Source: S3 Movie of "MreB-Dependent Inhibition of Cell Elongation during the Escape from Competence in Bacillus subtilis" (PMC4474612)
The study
The authors ask how the expression and position of MreB, a protein that guides sidewall growth in this rod-shaped bacterium, change between exponential growth, stationary phase and genetic competence (the state, reached by a minority of cells, in which DNA can be taken up).

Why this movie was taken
It is the stationary-phase member of a set of films of MreB and its relative Mbl in growing and stationary cells. Strain NC121 carries GFP-MreB (green) as its only MreB, at its native locus and under its native control. The strain also carries ComGA-RFP, a marker of competent cells, but only GFP is shown here. According to a figure legend, the cells filmed are non-competent. They were grown in competence medium at 37°C to stationary phase. Single panel, TIRF microscopy, which lights mainly the cell surface nearest the coverslip; 500 ms exposure, 1 image per second for 30 s. No scale bar or clock is printed.

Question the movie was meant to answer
Where is GFP-MreB in stationary-phase cells, and does its distribution change over time?

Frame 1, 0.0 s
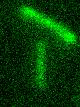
In these stationary-phase *B. subtilis* rods, GFP-MreB lies along nearly the whole cell length and does not resolve into separate patches, which suggests that much of it is not gathered into discrete assemblies on the membrane. MreB is an ATP-binding actin relative that forms short membrane-bound filaments. In exponentially growing cells, other work shows these as patches moving around the cell circumference, roughly across the long axis, with the enzymes that build sidewall peptidoglycan. Wall synthesis drives that motion, so it stops when synthesis is blocked. Nutrient-limited cells elongate little, so the film asks where MreB sits once this work declines, and whether it still moves.

Two non-competent cells are clearly visible. One has strong signal throughout, richer near both ends and in a stretch near the middle; the other is much dimmer, with weak, grainy unevenness. Because GFP-MreB is the only MreB, expressed from its native locus, the difference may reflect unequal MreB levels, but a cell lying farther from the coverslip would also look dimmer in TIRF. Unassembled MreB diffusing during the 500 ms exposure would give this smooth spread, although small filaments could be hidden in the noise. One frame cannot show movement; lasting enrichments would suggest anchored protein, and shifting ones mobile protein.

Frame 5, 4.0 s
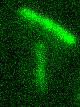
GFP-MreB stays spread along both cells over these four seconds and does not gather into separate travelling patches, but its enrichment in the brighter cell is not fixed. One pole stays relatively rich: the signal there is compact at 1 s, extends well toward midcell at 2 s, is weaker at 3 s, and at 4 s is strong again together with the middle. These changes reverse and have no consistent direction.

They also span a large part of the cell length within a second. In growing cells, wall-synthesis-driven patches move tens of nanometres per second around the circumference, so that machinery is unlikely to be the cause. Mobile, unassembled MreB is probably part of the explanation. However, the cells also shift slightly, and rocking against the coverslip would brighten or dim one end in TIRF without any protein moving. The dim cell's unevenness is too close to the noise to interpret.

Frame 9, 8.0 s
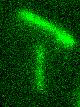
GFP-MreB remains continuous along both cells, with no separate patches resolving, but its enrichment within the brighter cell shifts again. The stretch near the middle that was rich at 4 and 5 s loses prominence as both poles become strong at 6 s. The pole that was already relatively rich then strengthens at 7 s and looks broader at 8 s, with weaker signal between it and midcell. That pole is thus the most persistent enrichment so far, though not a fixed focus.

Both cells move the same way by a similar small amount, and the brighter one keeps its angle, so the movement is mostly drift of the whole sample and gives no evidence that either cell rocks or pivots. Uneven contact with the coverslip could still affect TIRF brightness, but one that changes each second is not shown. Diffusing, unassembled MreB fits both the smooth spread and the brief, shifting enrichments, and no sustained, patch-like travel appears.

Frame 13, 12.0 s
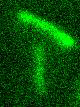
GFP-MreB still covers the whole length of both cells without forming travelling patches, and the brighter cell now shows a steadier asymmetry. Its rich pole stays strong from 8 to 12 s, on average at least 15% above the opposite pole, while the opposite pole is compact and bright at 9 s, weakens at 10 and 11 s as the middle stands out, and partly recovers by 12 s.

Unbound MreB in other work diffuses at about 0.5 square micrometres per second (PMC7468405). At that rate it would move roughly a micrometre in a second and even out a rod a few micrometres long within several seconds. Diffusion can therefore account for local enrichments that appear and vanish between frames, but not easily for a difference between poles that persists. The rich pole probably either retains some MreB, perhaps at the membrane, or simply lies closer to the coverslip in TIRF. The dim cell shows no change beyond noise.

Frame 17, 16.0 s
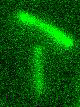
GFP-MreB keeps the same arrangement, continuous along both cells, and the brighter cell's asymmetry has now lasted about eight seconds. Its rich pole stays strongest, but the rich zone changes length: it is fairly compact at 13 s, reaches well toward midcell at 14 s, and is long again at 16 s. The opposite pole weakens at 14 s and is compact and bright by 16 s, while the rich pole remains strong.

Because one pole recovers without an obvious loss at the other, a simple back-and-forth transfer of MreB between poles is unlikely, although the brightest signal is partly saturated and could hide modest losses. Persistence still favours some retained MreB or a pole lying closer to the coverslip; the changing edges, renewed each second, fit mobile or briefly bound MreB. No patch crosses either cell, so wall-synthesis-driven motion remains undetected, though small or dim filaments could be missed. The dim cell's slight brightening at one end at 14 s does not last.

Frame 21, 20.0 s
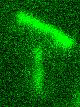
GFP-MreB still spans both cells, and the brighter cell keeps its polar asymmetry, now lasting about twelve seconds, while the rest of its signal rearranges from one second to the next. At 17 s the opposite pole weakens and a dimmer stretch separates it from a strong middle. By 18 s that stretch is filled and the pole is bright again, and from 18 to 20 s the weakest signal instead lies just on the rich-pole side of midcell.

Because the dim stretch fills within a second, it is unlikely to be a division septum or a lasting zone that excludes MreB. Unbound or briefly bound MreB could refill it that fast. The part of a third cell at the field's edge also looks brighter at 20 s, probably because the sample is drifting and brings more of that cell into view. The persistent pole again suggests retained MreB or closer contact with the coverslip, although much of that pole is now saturated. No patch travels across either cell, so there is still no sign of motion driven by wall synthesis.

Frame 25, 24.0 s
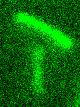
GFP-MreB again spreads through the whole brighter cell, and the polar asymmetry, now about fifteen seconds old, persists even though the cell looks almost uniform at 24 s. At 21 s the signal is strong from the middle to the rich pole. At 22 and 23 s it is strongest and broadest at that pole, with a weaker middle and opposite pole. At 24 s the middle and opposite pole look as bright as the rich pole, but much of the cell's axis has then reached the display limit. Along the less saturated flanks the rich pole remains about 15% brighter.

The background has also doubled since the start, so the display is being stretched as the film proceeds, and the uniform look at 24 s is not good evidence that MreB redistributed or that the cell settled onto the coverslip. The lasting bias still fits some retained MreB or a pole in closer contact with the glass. The dim cell varies only within noise, and no patch travels across either cell.

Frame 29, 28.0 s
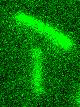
GFP-MreB stays spread along both cells, with no lasting redistribution. The brighter cell's axis is close to saturation, so the small differences seen along it between 25 and 27 s cannot be read as one pole losing and regaining protein. Its less saturated flanks are nearly even at 25 s, then favour the same pole again, by more than 20% at 28 s. The polar bias therefore varies in strength but keeps its direction. That fits weak retention of MreB or closer contact of that end with the coverslip.

In growing cells of the same strain, patches move at about 60 nanometres per second; at that rate one could have crossed the full visible cell width in these 28 seconds, yet none is seen. This fits MreB being little engaged in wall-building assemblies here. It does not show that such assemblies are absent, because other work finds longer, slower filaments in stationary phase (PMC6355991), and saturation in one cell and noise in the other could hide small ones. The dim cell shows no sustained rearrangement.

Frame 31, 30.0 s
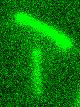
GFP-MreB ends the film as it began, continuous along both cells with no separate patches. In the brighter cell the opposite pole strengthens somewhat from 29 to 30 s and the axis looks evenly bright, but most of both poles has reached the display limit. The flanks, which are less saturated, remain about 10% brighter at the rich pole, so the asymmetry has weakened at most and has not clearly gone. A mostly unassembled or loosely membrane-bound pool probably explains the smooth spread, with slight retention or closer coverslip contact at one pole. The dim cell changes only within noise.

Over 30 s, then, the signal fluctuates locally without a lasting direction, and no patch-like travel across either cell appears. This is consistent with MreB largely disengaged from sidewall synthesis in stationary phase, but does not prove it: small or dim filaments could be hidden, and wall synthesis is not measured here.

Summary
MreB filaments bind the membrane and guide sidewall synthesis. In exponentially growing *B. subtilis*, other work shows them as patches driven around the cell circumference by that synthesis. Here, in two non-competent stationary-phase cells, GFP-MreB extends along nearly the whole cell from 0 to 30 s without resolving into travelling patches.

In the brighter cell, one pole is usually richer, most clearly from about 7 to 23 s. The opposite pole and the middle vary by several percent from second to second, beyond the background noise, and the pattern is renewed each second. The dimmer cell shows nothing lasting beyond noise.

The display brightens throughout: background more than doubles and much of the brighter cell saturates. Its even look at 24 and 30 s is therefore largely saturation; the less saturated flanks still favour the same pole. Both cells drift together, so rocking is not supported. A mostly unassembled or loosely bound MreB pool remains the likely explanation, with retention or closer TIRF contact at one pole.

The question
The movie answers this partly. GFP-MreB lies along almost the whole length of both cells, including the poles, as the frames at 0, 8, 16, 24 and 30 s show. Local enrichment in the brighter cell fluctuates without a sustained direction, over a polar bias that keeps its direction from about 7 s, and no patch crosses either cell. Two companion films sharpen this. Growing cells of the same strain show separate GFP-MreB patches that rearrange over seconds, and stationary cells filmed with the same 500 ms exposure show Mbl-GFP in separate patches that stay fixed for 30 s. The exposure alone therefore does not explain the smooth MreB. The overall location is stable, while the cause of the local changes is unresolved. Saturation and noise could hide small filaments, which other work reports for native GFP-MreB in all growth phases (PMC6355991), and two cells cannot represent the population.

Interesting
1. The two cells differ strongly in GFP-MreB signal throughout. Stationary-phase cells may contain unequal amounts of MreB, whose level falls as cells enter this phase (PMC6355991), but distance from the coverslip could also explain it, so confidence is low. Widefield total fluorescence beside a constitutive reporter, measured in many cells, would test this.

2. GFP-MreB reaches both poles of the brighter cell, and one is often richer. Growth-type MreB filaments mainly occupy the sidewall, so this could reflect unassembled protein or weak polar retention. The polar signal is clear, but retention is uncertain. Three-dimensional imaging with a membrane dye, an unfused GFP control and photobleaching of one pole could separate these.

3. Local enrichment in the brighter cell changes within a second, faster than growth-type patches travel. Unbound MreB, which moves roughly a micrometre per second at its measured diffusion rate (PMC7468405), could do this, as could brief membrane binding or small changes in TIRF depth. Faster, unsaturated imaging with a membrane reference, plus single-molecule tracking, would distinguish them.

